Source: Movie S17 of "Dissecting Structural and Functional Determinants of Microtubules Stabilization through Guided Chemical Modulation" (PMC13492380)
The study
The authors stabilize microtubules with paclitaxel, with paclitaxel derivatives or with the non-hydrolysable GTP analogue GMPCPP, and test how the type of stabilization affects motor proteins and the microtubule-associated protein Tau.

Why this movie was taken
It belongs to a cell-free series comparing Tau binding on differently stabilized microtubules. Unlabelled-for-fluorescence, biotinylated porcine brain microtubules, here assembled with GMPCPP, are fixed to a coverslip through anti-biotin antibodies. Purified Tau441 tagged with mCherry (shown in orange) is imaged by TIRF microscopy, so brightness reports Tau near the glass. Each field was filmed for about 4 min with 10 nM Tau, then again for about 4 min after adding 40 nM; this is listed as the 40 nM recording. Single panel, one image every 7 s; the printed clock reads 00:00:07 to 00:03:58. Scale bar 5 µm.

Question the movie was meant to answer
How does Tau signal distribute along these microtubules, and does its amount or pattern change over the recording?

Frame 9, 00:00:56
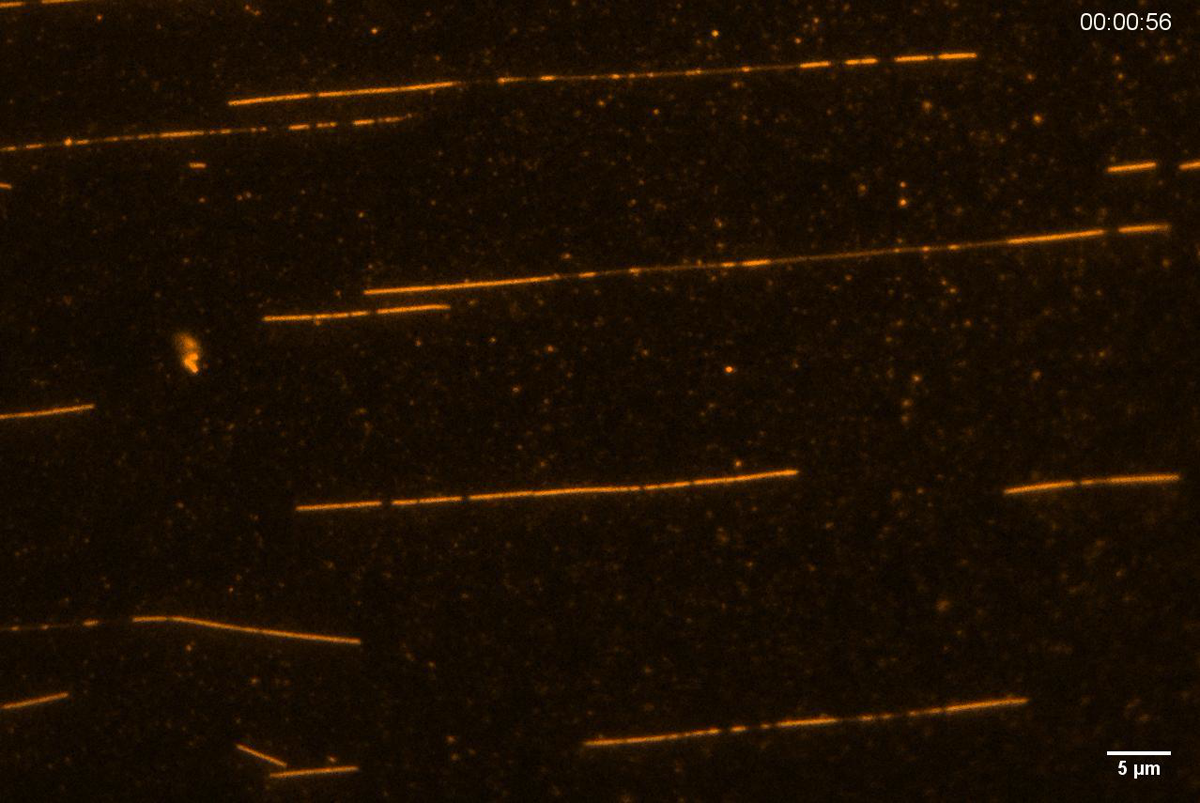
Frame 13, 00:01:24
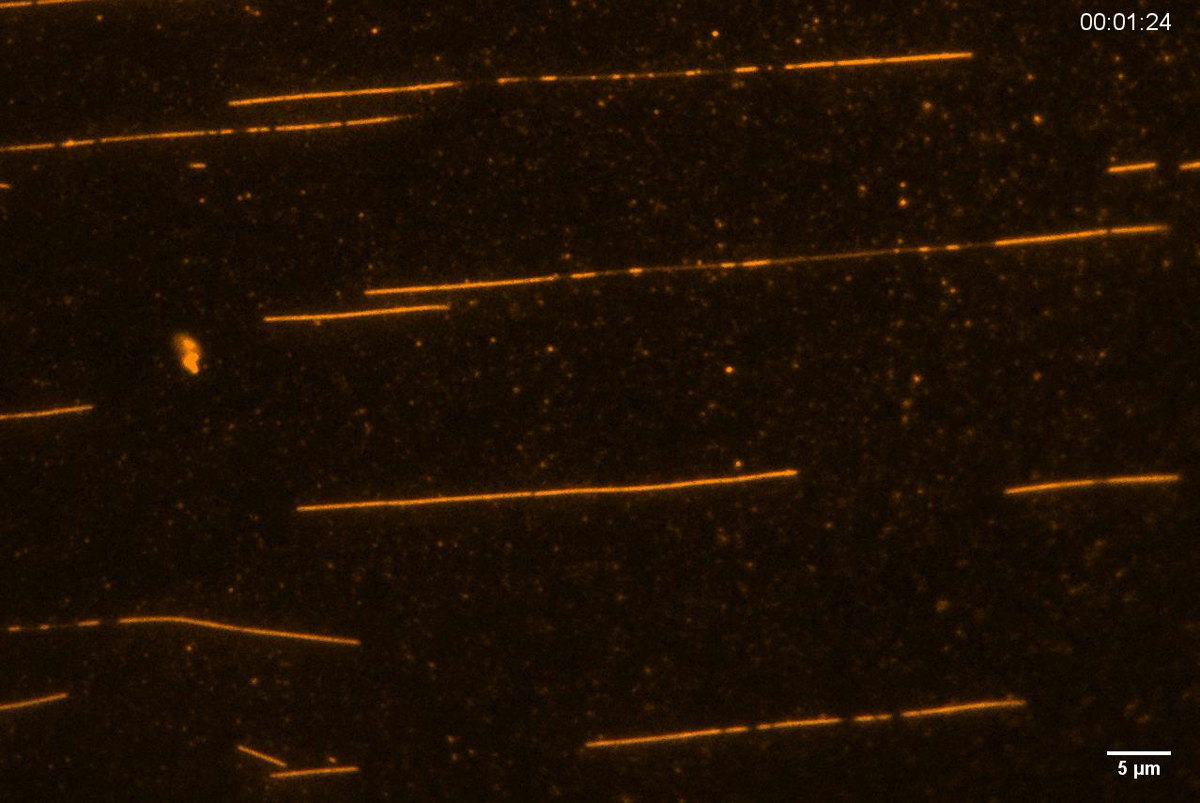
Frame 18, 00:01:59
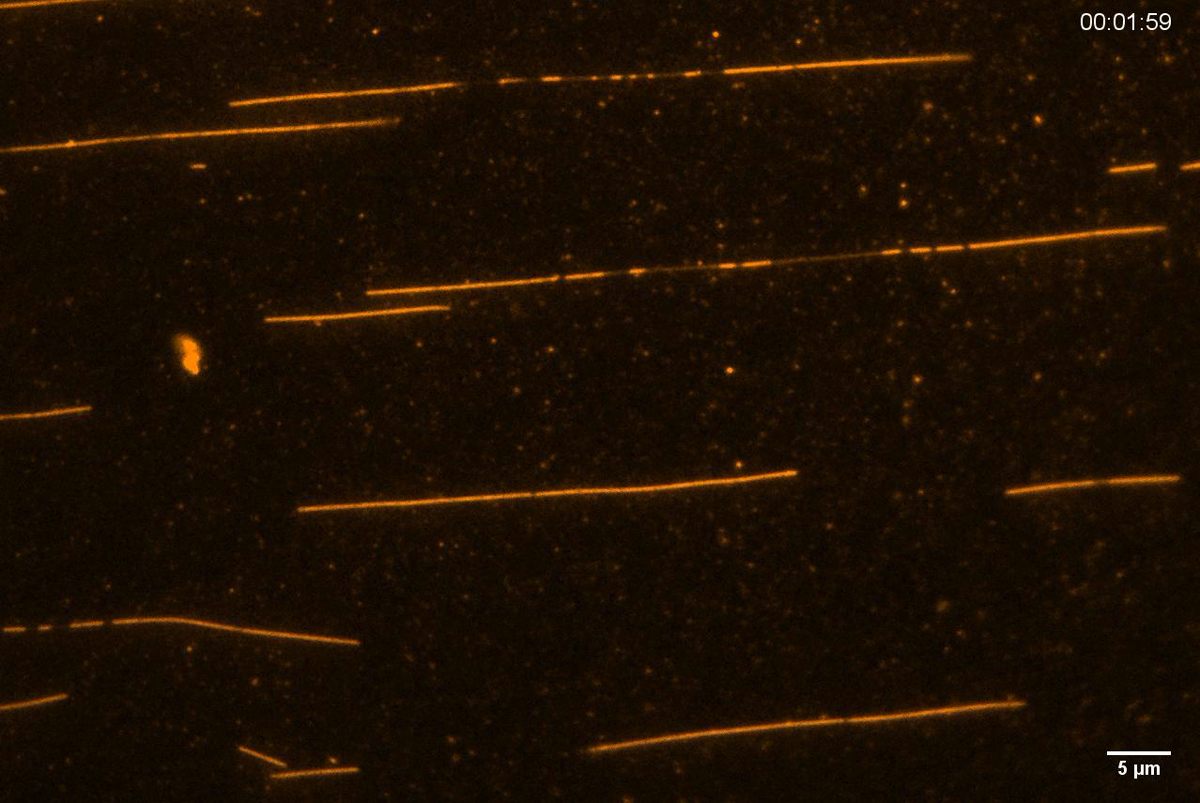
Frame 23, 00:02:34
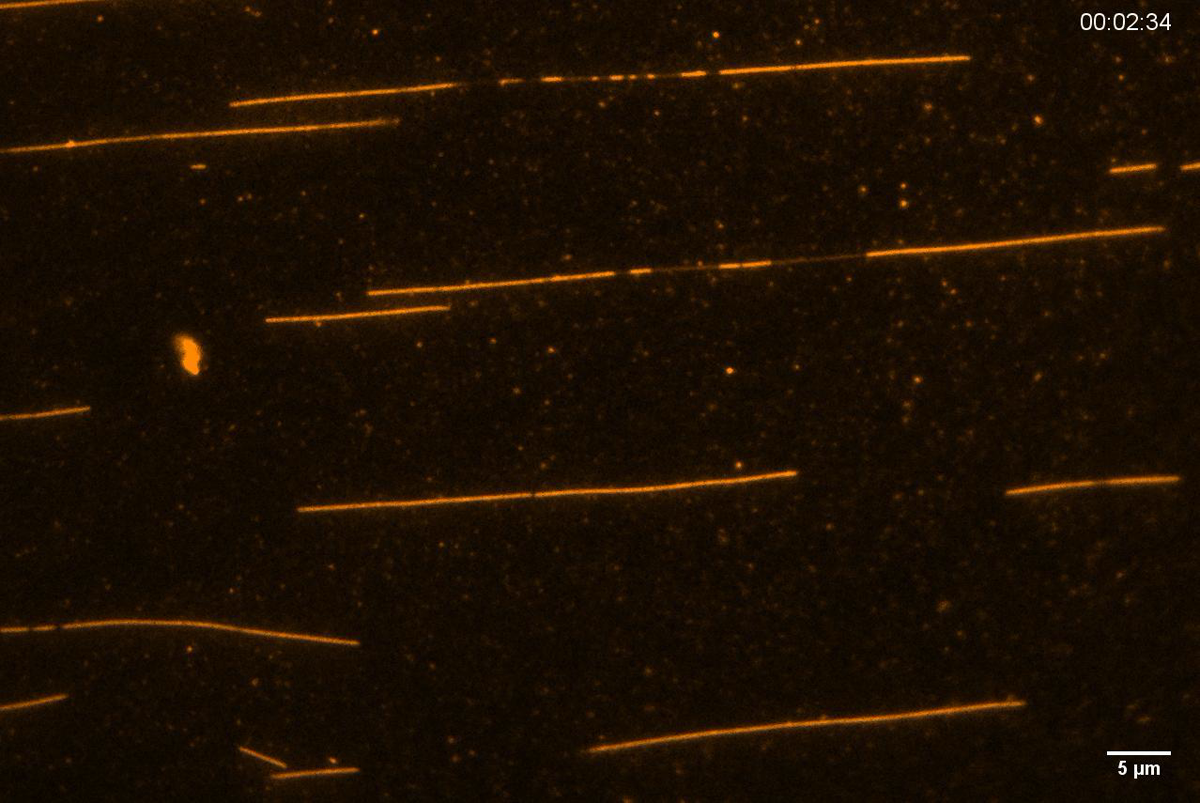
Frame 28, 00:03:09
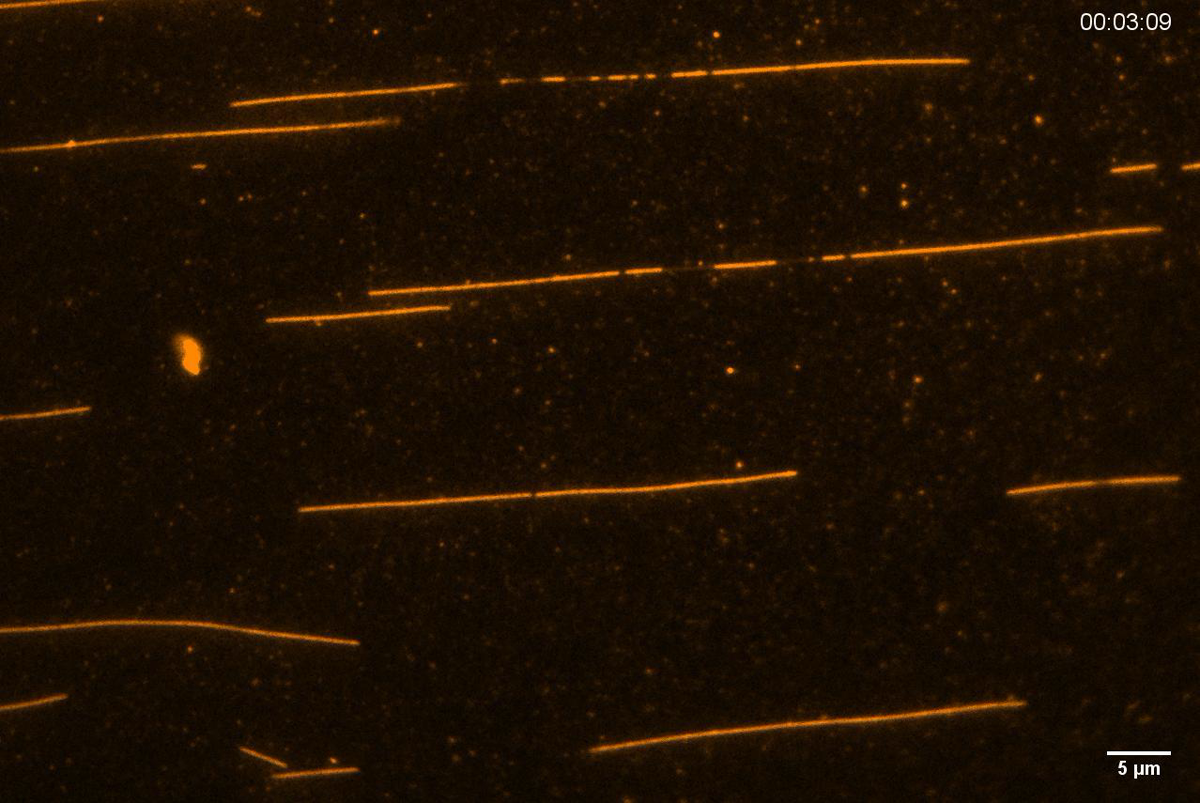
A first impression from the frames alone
Last Tau gaps close at about the moment filaments visibly change position or shape. Seen: between 1:38 and 1:45 the upper-left tip jumps back and sideways and its remaining gap disappears in the same 7 s interval. In that interval the lowest filament swings at one end and most of its remaining gap signal fills. The bent filament's kink also relaxes into an arc while its gaps fill. By contrast, the middle filament's ends stay put while its slit deepens. Inference: bare lattice held between surface anchors may be under tension that disfavours Tau, so releasing an anchor lets the gap compact and fill. The reverse order is also possible: completing the Tau coat pulls hard enough to break an anchor. Either would make Tau assembly sensitive to filament tension. The gaps were already narrowing, so coincidence is a real alternative.

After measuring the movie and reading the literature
Filament jumps do not time Tau gap closure
Three microtubules in this one movie really do shift suddenly while Tau is coating them, but most of their bare gaps close before or after the shift, and gap closing was already speeding up on the two clearest ones, so the movie does not show that a shift makes Tau fill a gap.

The causal claim needs tests that this file cannot give: changed anchoring, applied tension, faster frames. The one available test, whether gaps close faster at each shift, came out mixed.

Tau coats these microtubules in patches that spread and merge, so bare gaps shrink until neighbouring patches meet. Three of three named filaments do shift. At 1:38-1:45 the upper-left tip steps back about 10 px (0.8 um) and the lowest filament's left end swings about 5 px; at 2:20-2:27 the bent filament's kink relaxes by 1-2 px. Background spots show this is not the stage.

The timing is weaker than described. Of seven gaps open when their filament shifted, two closed in that interval, one of them a 2 px remnant; five stayed open. The upper-left gap remains visible for two more frames, and five of that filament's gaps had closed in the two intervals before.

Rates partly go against my reading. Fitting a blurred gap to each profile, all four gaps on the upper-left and lowest filaments closed faster than the control median at 15->16: mean 3.3 against 2.2 px, nominal p=0.006. The pooled test overstates this. The same filaments average 2.4 px at other times, and their rate had already risen to 3.0 in the interval before; it was 3.4 afterwards, in one gap. The bent filament shows no speed-up: 0.0, 2.2 and 2.0 px in its three gaps, against about 1.8 usually. On the upper-left and lowest filaments the gaps also lie away from the parts that visibly moved. An effect of release on Tau filling is therefore not shown, though a small one is not excluded.

The shifts may come from Tau pulling on the lattice. Three filaments shorten as coverage rises, and on one of them texture inside the coat is drawn inward. This agrees with published compaction. That it loosens anchors is untested, and end loss is not excluded.

The label is doubtful. The paper describes diffusive Tau on GMPCPP microtubules, while this movie shows sharp envelopes. The file listed as S18 shows the same field and starts in this movie's final state (correlation 0.94), and two files captioned as Tau movies show cells. This is probably a first, 10 nM recording of some stabilizer that cannot be named; growth here is slower than any rate the paper gives. No source figure could be opened.

Verdict: shifts real, coincidence partial, coupling unsupported.

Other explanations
1. Release of tension lets gaps fill (first reader), about 8%. For: 4 of 4 gaps at 15->16 above control median, upper-left interval the fastest of 8, still filaments near their usual rate in that interval (mean 2.05, n=5). Against: rise begins before the shift, 0 of 3 bent-filament gaps speed up clearly, gaps lie outside visibly shifted parts, only 2 shift intervals.

2. Completing the coat breaks an anchor. As stated, about 5%: all three filaments still had open gaps after shifting. In the weaker form, where accumulated compaction strains anchors, about 35%: shortening with coverage on 3 filaments and an inward tip recoil; no anchor was observed.

3. Flow or handling disturbance, about 10%. For: two filaments shift in the same 7 s. Against: background and other filaments stay put.

4. Stage drift: rejected. Blur of narrow gaps: it exaggerates threshold closing, but does not explain the fitted excess.

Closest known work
- PMC13619133 (opened): nearest. States, citing Siahaan 2022, that Tau compacts taxol lattices in cooperative binding and does not form envelopes on GMPCPP. Same: sharp envelopes with gaps. Differs: passages read do not treat anchor slips or tension.
- PMC13714281 (opened): Tau compacts the lattice, by SiR-tubulin loss. Differs: no filament motion in the passages read.
- PMC13128492 (opened): envelopes protect GDP, not GMPCPP, microtubules from katanin.
- PMC9613621 (Siahaan 2022): not openable. From memory it links envelopes to compaction and their loss to lattice extension; lead only.
What is left as new: nothing established; only the unproven rate rise near one shift interval.

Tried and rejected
- Missing-signal measure: abandoned. It rises before closure for upper-left 238 and low 748, which is not physical, because flanks were still uncovered. My earlier 'no break' rested partly on it and is withdrawn.
- Threshold widths: exaggerated for gaps under about 9 px; kept for counts only.
- Gap fit of bent x~31 failed in a check and was recovered in a check.
- Percent slopes in a check: dominated by dim early frames on short filaments; not used.
- Upper-left tip tracking in a check: unstable, replaced by a check.
- Closure counts in a check include some flicker on dim stretches (such as upper left 22->23) and miss gaps under 3 px; used only for the five upper-left closures in frames 13-15.

